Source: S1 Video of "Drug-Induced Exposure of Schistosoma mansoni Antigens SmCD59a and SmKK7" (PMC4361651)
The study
The authors grow larvae (schistosomula) of the blood fluke S. mansoni in culture with human white blood cells, serum and whole blood. They add one of three anthelmintic drugs (praziquantel, artemether or oxamniquine) at different larval ages, then examine the larvae's shape, growth, gut and motility, and whether antibodies can reach two parasite antigens.

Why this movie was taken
It is the negative control for the drug movies. The drugs were dissolved in DMSO, so these larvae got only 0.1% DMSO in medium, the content matching the highest drug dose. DMSO was added on day 14 after transformation from cercariae, and the larvae were analysed on day 21. It is a single-panel light-microscope view of several living larvae, with no fluorescent marker. The paper describes the black material in the gut of cultured larvae as hemozoin, from blood feeding. There is no printed clock or scale bar; the frame interval is not stated, and the movie does not span the seven days of treatment as far as can be told.

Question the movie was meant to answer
What do the shape, gut and movement of larvae look like with solvent alone?

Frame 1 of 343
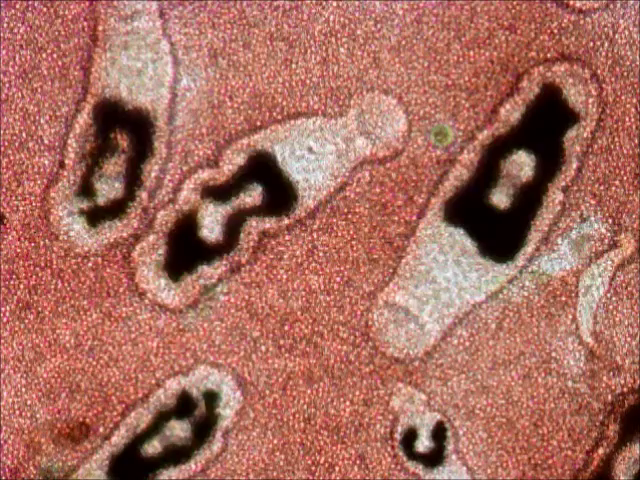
These are 21-day *Schistosoma mansoni* larvae, young blood flukes living among a dense carpet of what are probably the supplied red blood cells. A schistosomulum is a muscular sac enclosed by a living syncytial tegument, and beneath it circular and longitudinal muscles lengthen, shorten and bend the body. It swallows blood through the mouth in the oral sucker. In adults the gut forks into two caeca that rejoin and run on to a blind rear end, so waste must leave by the mouth [PMC4133383]. Proteases there digest haemoglobin, and the toxic haem released is crystallised into hemozoin.

The larvae have evidently fed: dense black hemozoin fills their guts, and in several it outlines paired caeca around a pale island of tissue. In the central larva the caeca merge into one mass toward the rear, matching the adult layout. The small larva runs out of view, so only one end shows, with a horseshoe of pigment where two limbs join; its true size and stage cannot be judged. The pale end with a rounded tip is probably the head and oral sucker. Body margins look continuous, and the central larva's wavy flanks suggest local muscle contraction, though a still cannot prove movement.

With DMSO alone, the coming frames test whether these muscles work and shift the gut contents, giving the baseline for judging drug damage.

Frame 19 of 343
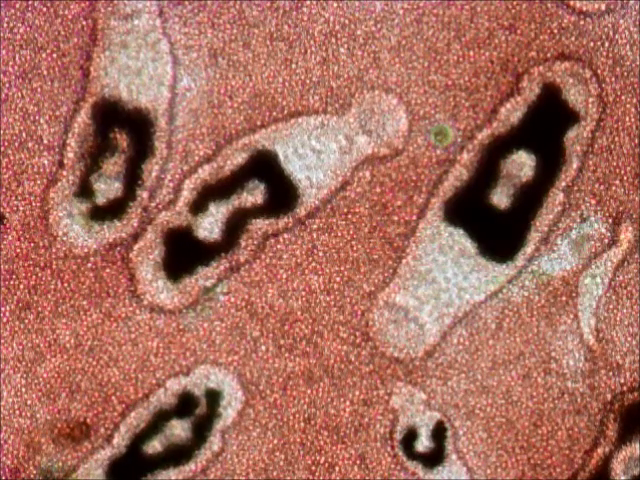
The central larva's body wall is working, and its gut contents move with it. The waves along its flanks smooth out over the interval, especially the dent beside the mid-gut, while the head end stays nearly in place. This supports the earlier reading of those waves as local contraction: the muscle there has probably relaxed or passed tension to neighbouring fibres, rather than the tegument being permanently ruffled.

Inside, the hemozoin along one caecum first forms a thin bridge between the front and rear masses. The bridge then breaks, leaving a pale gap that persists while the flank goes on smoothing. The crystals have probably been pushed aside as the caecum narrowed there, by its own wall muscle or by pressure from the body wall; rotation of the gut could also contribute. Pigment is redistributed, with no sign of expulsion.

The neighbouring larvae hardly change shape, so activity is uneven even with solvent alone, and a brief still spell need not mean paralysis.

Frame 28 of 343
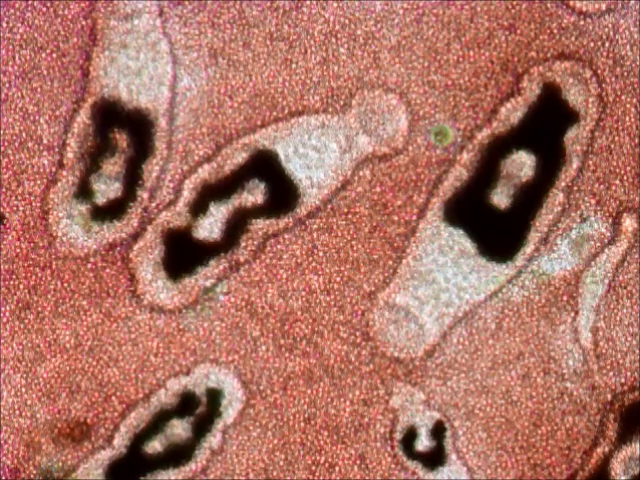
The larvae are in a quiet spell: the body-wall muscles of the central larva have largely settled, and its head, flanks and rear keep nearly the same outline. The break in the hemozoin along one caecum stays open, while the other caecum still joins the front and rear masses. No pigment visibly passes through the gap, so the gut is probably holding its contents between bouts of muscle activity. A stable gap could mean a caecal wall that stays narrowed, or simply that nothing is pushing crystals back into that stretch.

The large neighbour and the smaller larvae also keep their gut patterns, with continuous body margins. The clearest change is in the slender pale structure beside the large larva, whose lower part straightens slightly. It may be part of another worm, but without visible gut pigment, passive drift cannot be excluded.

Such pauses belong in the solvent baseline: motility here is intermittent and has to be judged over longer stretches.

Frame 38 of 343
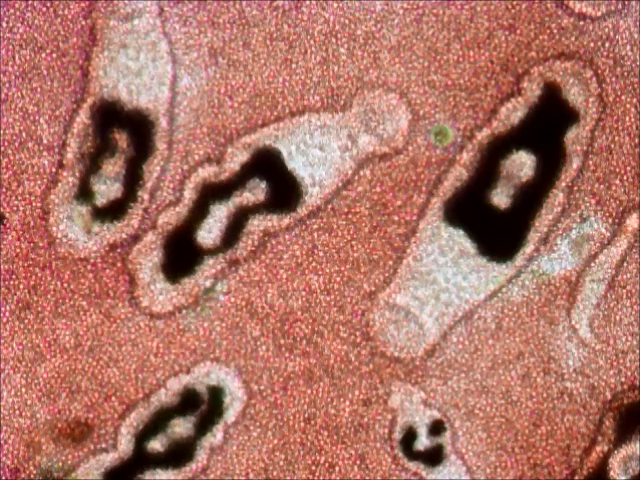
The central larva has resumed muscle activity and its gut has refilled the broken stretch. As the flank beside the gap begins to buckle, hemozoin rejoins the front and rear masses, and the caecum then stays continuous while the flank's folds deepen. The rear mass becomes slimmer, so crystals were probably squeezed forward from it. Head and tail stay nearly in place, which favours local body-wall contraction over shortening of the whole worm, although the caecum's own muscle could contribute. The gap was therefore a reversible emptying, not a lasting constriction. It opened as the flank smoothed and closed as it folded, linking gut flow to body-wall movement.

The small larva does the reverse: one arm of its hemozoin horseshoe separates into an isolated clump and remains apart, probably through local gut squeezing or a slight turn of the body. The slender neighbour bends and its lower end broadens, making a living worm more likely than drifting debris. The large larva stays quiet.

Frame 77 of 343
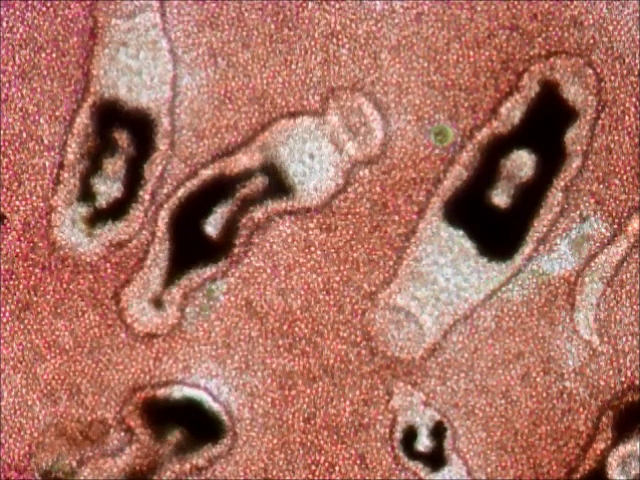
The central larva now works its whole body, with muscle contraction passing between regions and driving the gut contents both ways. First the caecum opposite the one that had broken before thins and parts from the rear mass, its tip drawing headward, then rejoins as pigment packs into the mid-gut. Either branch can therefore empty at its rear while the other stays full. Circular muscle probably tightens near the rear meanwhile, pinching a waist in front of a rounded tail tip. The hemozoin stem there thins to a thread and breaks, leaving a small speck in the tip. The head end draws back and a neck forms behind it, probably through longitudinal muscle shortening; its cup-like shape supports the oral-sucker reading.

The front caeca then thin as the body narrows around them, and a tapering stem reaches the tail speck again. The rear gut was therefore emptied reversibly, with no visible expulsion.

The lower neighbour pulls into a rounded dome and its paired caeca merge into one dark cap, probably by contracting and bending out of the focal plane. The small larva's separated clump rejoins its horseshoe, so that break was temporary too. The large larva remains quiet.

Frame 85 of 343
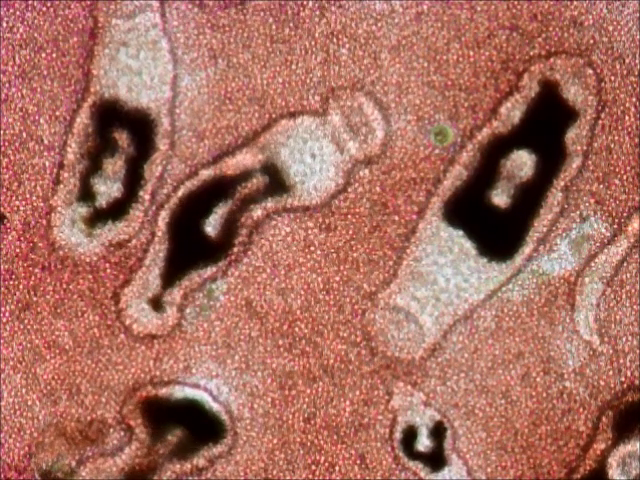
The central larva is quietly moving gut contents rearward while holding its contracted posture. Hemozoin runs down the tapering stem: the faint speck in the tail tip darkens and enlarges, and the stem reaching it thickens. At the same time the front caecal arms thin slightly and the pale tissue between them reaches further toward the head, so the pigment was probably drawn from there. The rear gut is thus refilling after its earlier emptying.

The neck, the waist and the rounded tail tip barely change, so this flow needs no large body-wall movement. The gut's own muscle is probably squeezing the front, or the rear muscle is relaxing enough to let the lumen reopen under internal pressure; the frames cannot separate these. This loosens the earlier link between gut flow and flank folding: the two can occur together, but need not.

The lower neighbour stays drawn into its dome, and the large and small larvae remain quiet with their gut patterns intact.

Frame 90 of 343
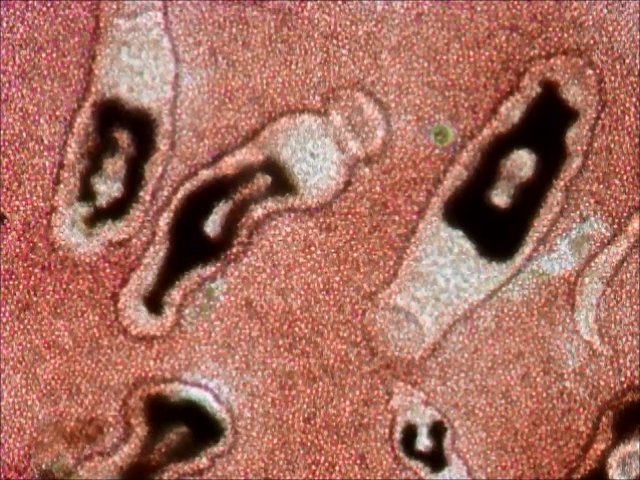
The central larva's rear gut goes on filling, and this time the body wall yields with it. The hemozoin thread to the tail tip widens steadily into a thick stem, and the former tail speck becomes its blunt end. The waist in front of the tip softens over the same interval, so the rear circular muscle has probably relaxed and let the lumen reopen. That favours rear relaxation as at least part of the cause, though squeezing by the gut wall farther forward could still supply the push. The front pigment does not empty further, so the extra crystals more likely come from the mid-gut mass than from the front arms.

The head end stays drawn in behind a slightly sharper neck, showing that front and rear muscles can be in different states at once.

In the lower neighbour, the dark cap opens into two limbs with pale tissue between them, and pigment reaches farther along the body. Its caeca had thus merged only in appearance, through contraction or tilt. The other larvae stay quiet.

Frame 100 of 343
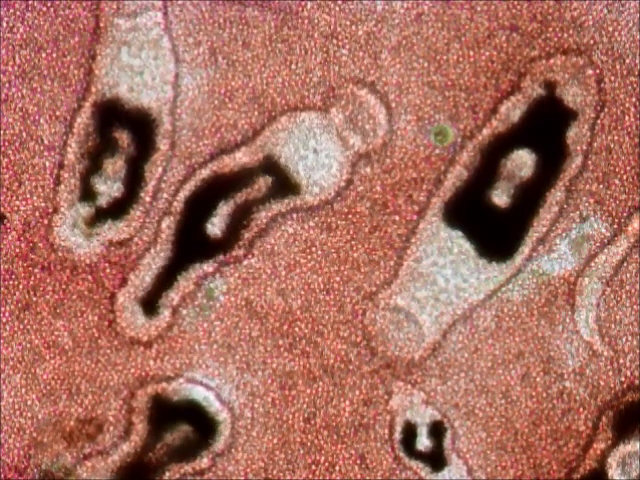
The central larva's rear gut stops widening, and the body wall in front of it now tightens. The rear half narrows progressively between the mid-gut and the tail, and the funnel of hemozoin there becomes a longer, more even rod that still reaches the tail tip. Circular muscle has probably contracted a little farther forward than the earlier waist, squeezing the rear of the mid-gut mass while leaving the tip open. The pigment column stays unbroken, so this is a milder squeeze than the one that emptied the stem. The front pigment edges slightly toward the head and the pale island opens a little, which suggests some contents moved forward, although simple stretching of the gut could look similar. The head remains drawn in behind its neck.

The large larva ends its long stillness at the hindmost part of its gut: the pigment's blunt rear tip narrows to a small nipple while the flanks stay still, so the gut's own wall has probably begun to squeeze there. In the lower neighbour, the dome and its dark cap narrow slightly, probably through slow contraction or tilt. The small larva stays quiet, so activity under solvent remains uneven between individuals.

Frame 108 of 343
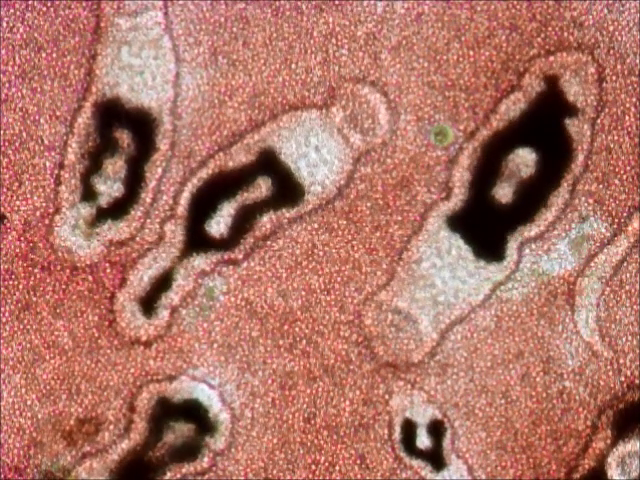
The central larva's rear squeeze has tightened into a true pinch, and the contraction appears to have travelled forward. The body wall now forms a narrow waist just behind the mid-gut, where the hemozoin rod thins, mostly late in the interval, to a barely continuous thread. Some pigment stays trapped in the tail, while the mid-gut shortens into a plumper ring and its front arms thicken. Contents were therefore probably pushed headward by circular muscle, strengthening the earlier hint of forward flow; longitudinal shortening may also help bunch the mid-gut.

The large larva now works both ends of its gut. Late on, its flanks dent on both sides near the head-facing end and the pigment there narrows in step, as expected of body-wall circular muscle. At the tail end the pigment is drawn into still narrower points beside an almost unmoved flank, which fits gut-wall squeezing. Its earlier stillness was a pause rather than paralysis.

In the lower neighbour, pale tissue reappears inside the dark cap, leaving a thinner arch of pigment. That fits caeca parting or tilting back into view. The small larva stays quiet.

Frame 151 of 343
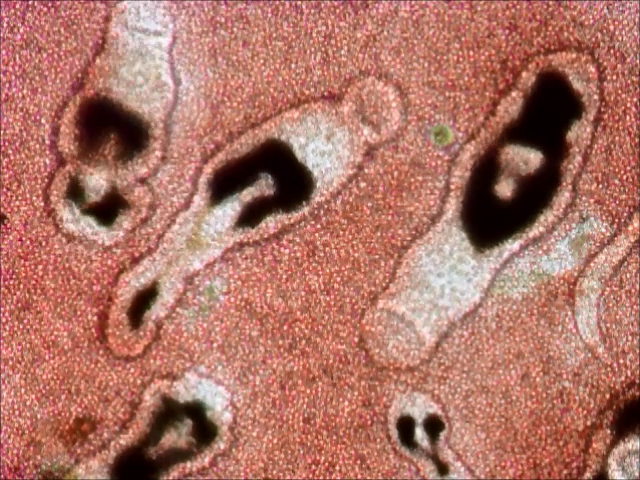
The central larva completes its pinch, emptying the junction where its caeca meet. The hemozoin thread breaks first, isolating a clump in the tail; later the rear of the pigment ring opens and its two arms shorten headward. A faint brownish trace remains at the junction, as if the lumen were nearly drained. Meanwhile the waist smooths into a longer, slender rear body, so circular squeezing has probably given way to elongation; gut-wall muscle may also be pushing pigment forward.

The large larva sends a constriction headward along its gut. The squeeze that began at the tail end first pinches off a rear knob of pigment, then shifts forward until it narrows the caeca at the rear edge of the pale island, and the knob fills out behind it. The flanks beside the knob stay almost straight, so this is probably peristalsis of the gut wall. The head-facing gut meanwhile tapers and draws back tailward, then advances again.

The larva beside the central one tightens a deep waist late in the interval, splitting its gut pigment into front and rear masses; the front one blurs, probably tilting out of focus. The small larva's horseshoe becomes two rounded clumps with a thin stem running out of view, as expected of paired caeca joining in one rear tube.

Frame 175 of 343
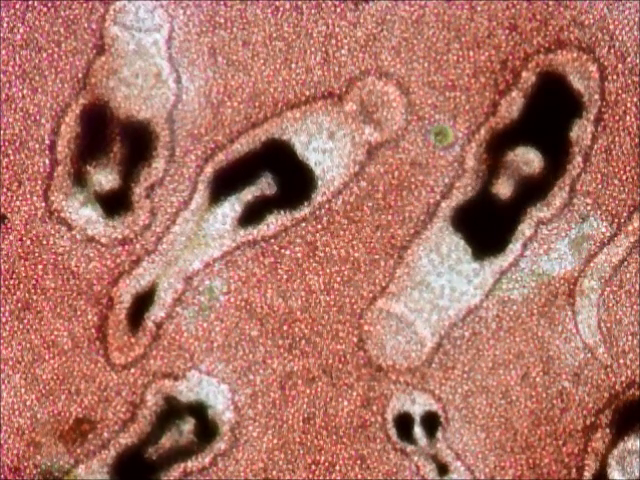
The larva beside the central one releases its waist, and its gut reconnects, so that split was another reversible squeeze. As the constriction eases, mostly in the second half of the interval, the front hemozoin mass opens into two limbs, and one extends back to meet the rear clump. Circular muscle has probably relaxed and let the caeca refill, although untilting of the still-blurred front may help separate the limbs.

The large larva is squeezing its gut headward. Its body narrows around the pale island, one caecum beside it thins, and the pigment's tapered head-facing end fills out into a blunt lobe closer to the head. A new waist then pinches that lobe, suggesting that circular contraction travels forward.

The central larva keeps its two gut arms and its emptied junction, while its tail tip slowly extends and narrows around the trapped clump, consistent with continued elongation. In the small larva, the stem nearly separates from the paired clumps, probably through a local squeeze.

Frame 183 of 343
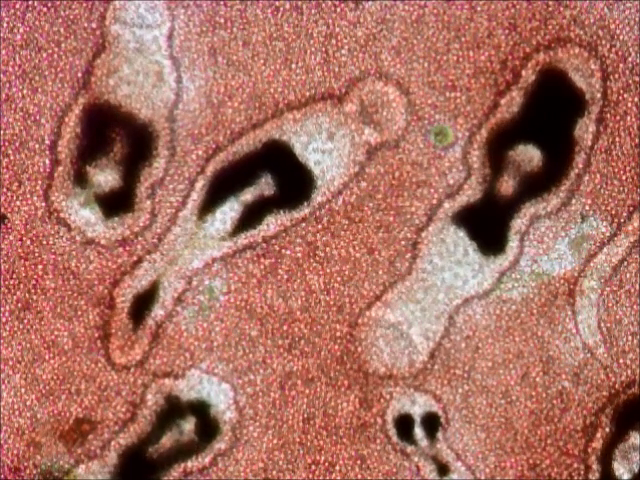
The large larva now tightens its body wall at two levels at once. The waist across its gut deepens steadily beside the head-facing end of the pale island, while a second narrowing appears early in the pale forebody between gut and oral sucker, leaving a bulge between them. The gut constriction that had crept headward from the tail end, over about a quarter of the body length, has thus stalled here and drawn in the flanks, so body-wall circular muscle has probably joined the gut wall. The forebody narrowing is a separate band. The head edges forward slightly, as expected if squeezing a fluid-filled body lengthens it.

The gut waist shrinks the head-facing hemozoin lobe into a wedge, while the caeca beside the pale island thicken. Some contents were therefore probably pushed back rearward, though the lumen stays continuous.

The central larva's two gut arms lengthen and taper tailward, perhaps beginning to refill the emptied junction, which remains open. In the larva beside it, the separated front limbs join across their gap into a ring, through refilling or untilting. The small larva stays quiet.

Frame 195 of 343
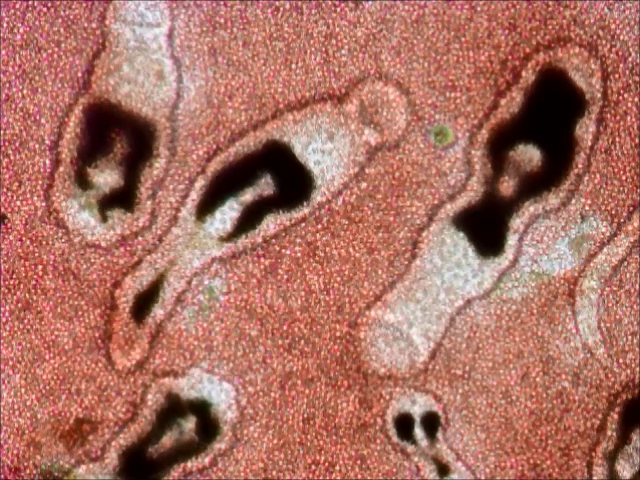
The larva beside the central one is now emptying the rear of its gut. Hemozoin withdraws step by step from the hindmost part of its pigment ring, turning a blunt end into a thin hook with pale tissue beside it. The body outline hardly changes, so the gut's own muscle is the likelier driver, although a slight tilt could also thin the pigment. Its refilling after the waist released was therefore not a lasting state.

In the central larva, the two gut arms taper a little farther tailward and the trapped tail clump draws out headward into a slim spindle. The ends approach across the brownish junction without meeting. This modestly supports refilling from both sides, but stretching of the rear body could also draw the pigment out.

The large larva holds its gut waist with the lumen still continuous, while its forebody flanks straighten slightly, probably as the forward band relaxes. The fixed waist looks like sustained contraction. The small larva stays quiet.

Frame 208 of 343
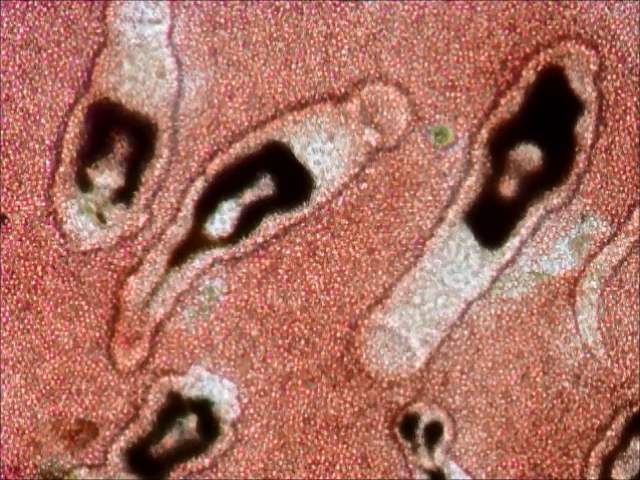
The central larva has emptied its tail gut forward and closed the drained junction. The trapped hemozoin clump first draws out into a rod, then meets the two caecal arms. Its rear end then thins and clears, leaving a tapered stem at the junction and almost no pigment in the tail. That loss shows real headward transport, so stretching alone no longer explains the spindle. The rear body barely changes outline, so a wave of gut-wall contraction running headward is the likeliest driver, with the junction probably relaxing to receive the contents.

The large larva releases its gut waist: its flanks straighten and the pigment wedge broadens into a blunt lobe continuous with the caeca. The band was thus a held but reversible contraction, and the forebody is now a smoother tube.

In the larva beside the central one, the thin hook breaks, leaving a fading speck as rear emptying continues. The small larva stirs late, its paired clumps shifting as if its body were turning.

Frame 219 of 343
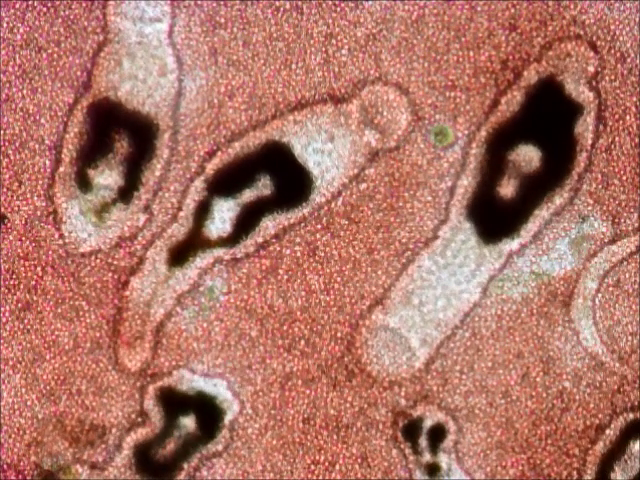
The central larva keeps packing its gut contents headward. The tapered stem left at the junction draws up into a short, blunt, darker plug, while the pigment thins where one caecal arm joins it. The emptied tail does not refill, and its outline barely changes, so gut-wall contraction remains the likelier driver. The thinned arm suggests the squeeze is reaching the caeca, though none of their contents can be seen to move on.

The large larva redistributes pigment toward mid-gut: hemozoin retreats a little from the tail, the tapered head-facing lobe rounds off, and the notch between that lobe and the caeca fills out. The former waist has thus relaxed fully.

The lower neighbour tightens a waist behind its dome, and its caeca narrow there in step, fitting circular contraction. In the small larva, the stem rounds into a third clump beneath the pair, through local squeezing or continued turning. The slender neighbour bows into a stronger arc, further supporting a living worm. The larva beside the central one stays quiet after its rear emptying.

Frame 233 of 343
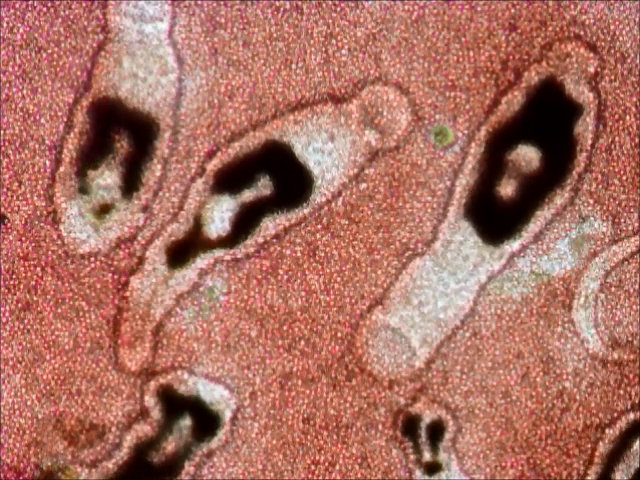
The central larva is clearing one caecum from the rear while its neighbour stays filled. The thinned arm next to the plug holds through most of the interval, then parts late. Its forward remnant ends bluntly, and only a brownish trace is left where it joined. The plug meanwhile becomes thicker and rounder, still fed by the other arm. The rear outline barely changes, so local squeezing by that caecum's own wall is likely, sending crystals headward, into the plug, or both. This supports the idea that the squeeze had reached the caeca, and suggests that each can contract independently.

In the larva beside it, the fading rear speck darkens again late, so a little pigment has probably returned to the emptied rear, unless tilt brought it into view.

The lower neighbour's pigment narrows at its waist and extends farther along the body, fitting circular contraction pushing contents away from the dome, perhaps with some turning. The large larva narrows its forebody slightly beside the gut, and the small larva changes little.

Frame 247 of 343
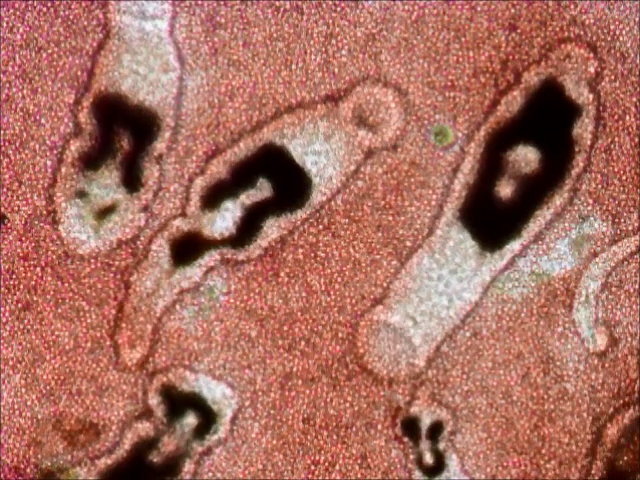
The central larva's body wall now joins the gut in isolating the rear plug from one side. A narrow dent deepens beside the cleared caecal stretch, most sharply at the end of the interval, so local circular contraction probably adds to the squeezing by the gut wall. The forward remnant of the cleared caecum narrows and reaches slightly tailward but does not rejoin the plug. The opposite caecum keeps a dark, continuous bridge to the plug, so one branch still supplies the junction while the other is shut. The head draws back late and its sucker rounds up with a dark centre, consistent with longitudinal shortening and a tightening or tilting cup; no feeding is visible.

In the larva beside it, one flank notches late and the nearby caecal limb thins, while the rear speck persists. The lower neighbour's pigment thins and begins to separate at its waist, as expected if that squeeze tightened, though tilt could contribute. The small larva's rear clump enlarges and connects more broadly with one arm. The slender neighbour's lower end swings in and becomes knob-like, again favouring a living worm. The large larva changes little.

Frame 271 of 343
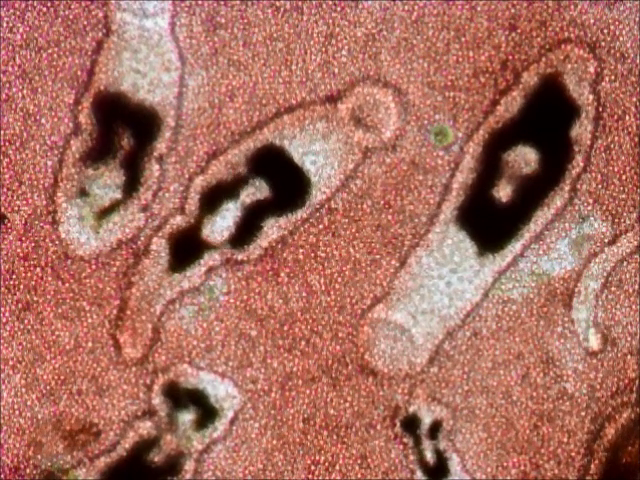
The central larva swaps which caecum feeds its rear plug, showing that its paired gut branches can fill and empty out of step. A squeeze near the front of the cleared caecum cuts a segment of hemozoin off from the front mass by mid-interval, and that segment moves tailward until its blunt end meets the plug. The new link then thickens, while the segment's front end regains a thin connection. Over the same time the opposite bridge, dark and continuous at the start, narrows to a brownish thread.

Closing in front and advancing behind is what a gut-wall squeeze driving contents rearward should look like. Crystals may also pass through the plug from one caecum to the other. The body outline changes little, favouring local gut muscle, so flow can reverse without a large body movement.

In the larva beside it, one limb lengthens to rejoin the rear speck late, rebuilding the hook and supporting real refilling. The lower neighbour's dome becomes more angular as its pigment thins, through contraction or tilt. The small larva keeps one arm joined to its rear clump while the other shrinks. The large larva stays quiet.

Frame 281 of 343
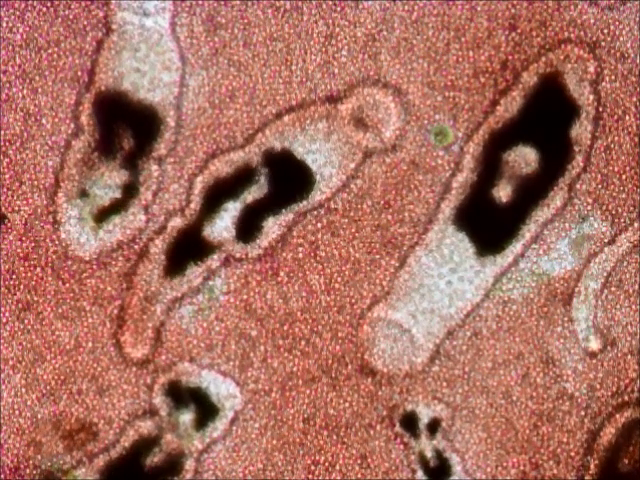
The central larva's refilled caecum takes in a load and passes it tailward. The squeeze near its front end first relaxes, letting hemozoin from the front mass broaden the link, then tightens again late until only a faint thread remains. Meanwhile the link to the rear plug thickens and the plug draws out tailward. This single cycle suggests that the caecal wall admits a load, closes behind it and pushes it back, although pigment volume cannot be measured here. The opposite caecum stays cut off from the plug with a blunt rear end. The flank dent beside the plug softens, so body-wall relaxation may make room.

In the larva beside it, the rear hook thickens while the limb feeding it narrows, further supporting real refilling. The small larva's remaining arm loses its link to the rear clump, leaving three separate clumps, probably through local squeezing. The lower neighbour's pigment thickens slightly within its dome, through refilling or tilt. The large larva stays quiet.

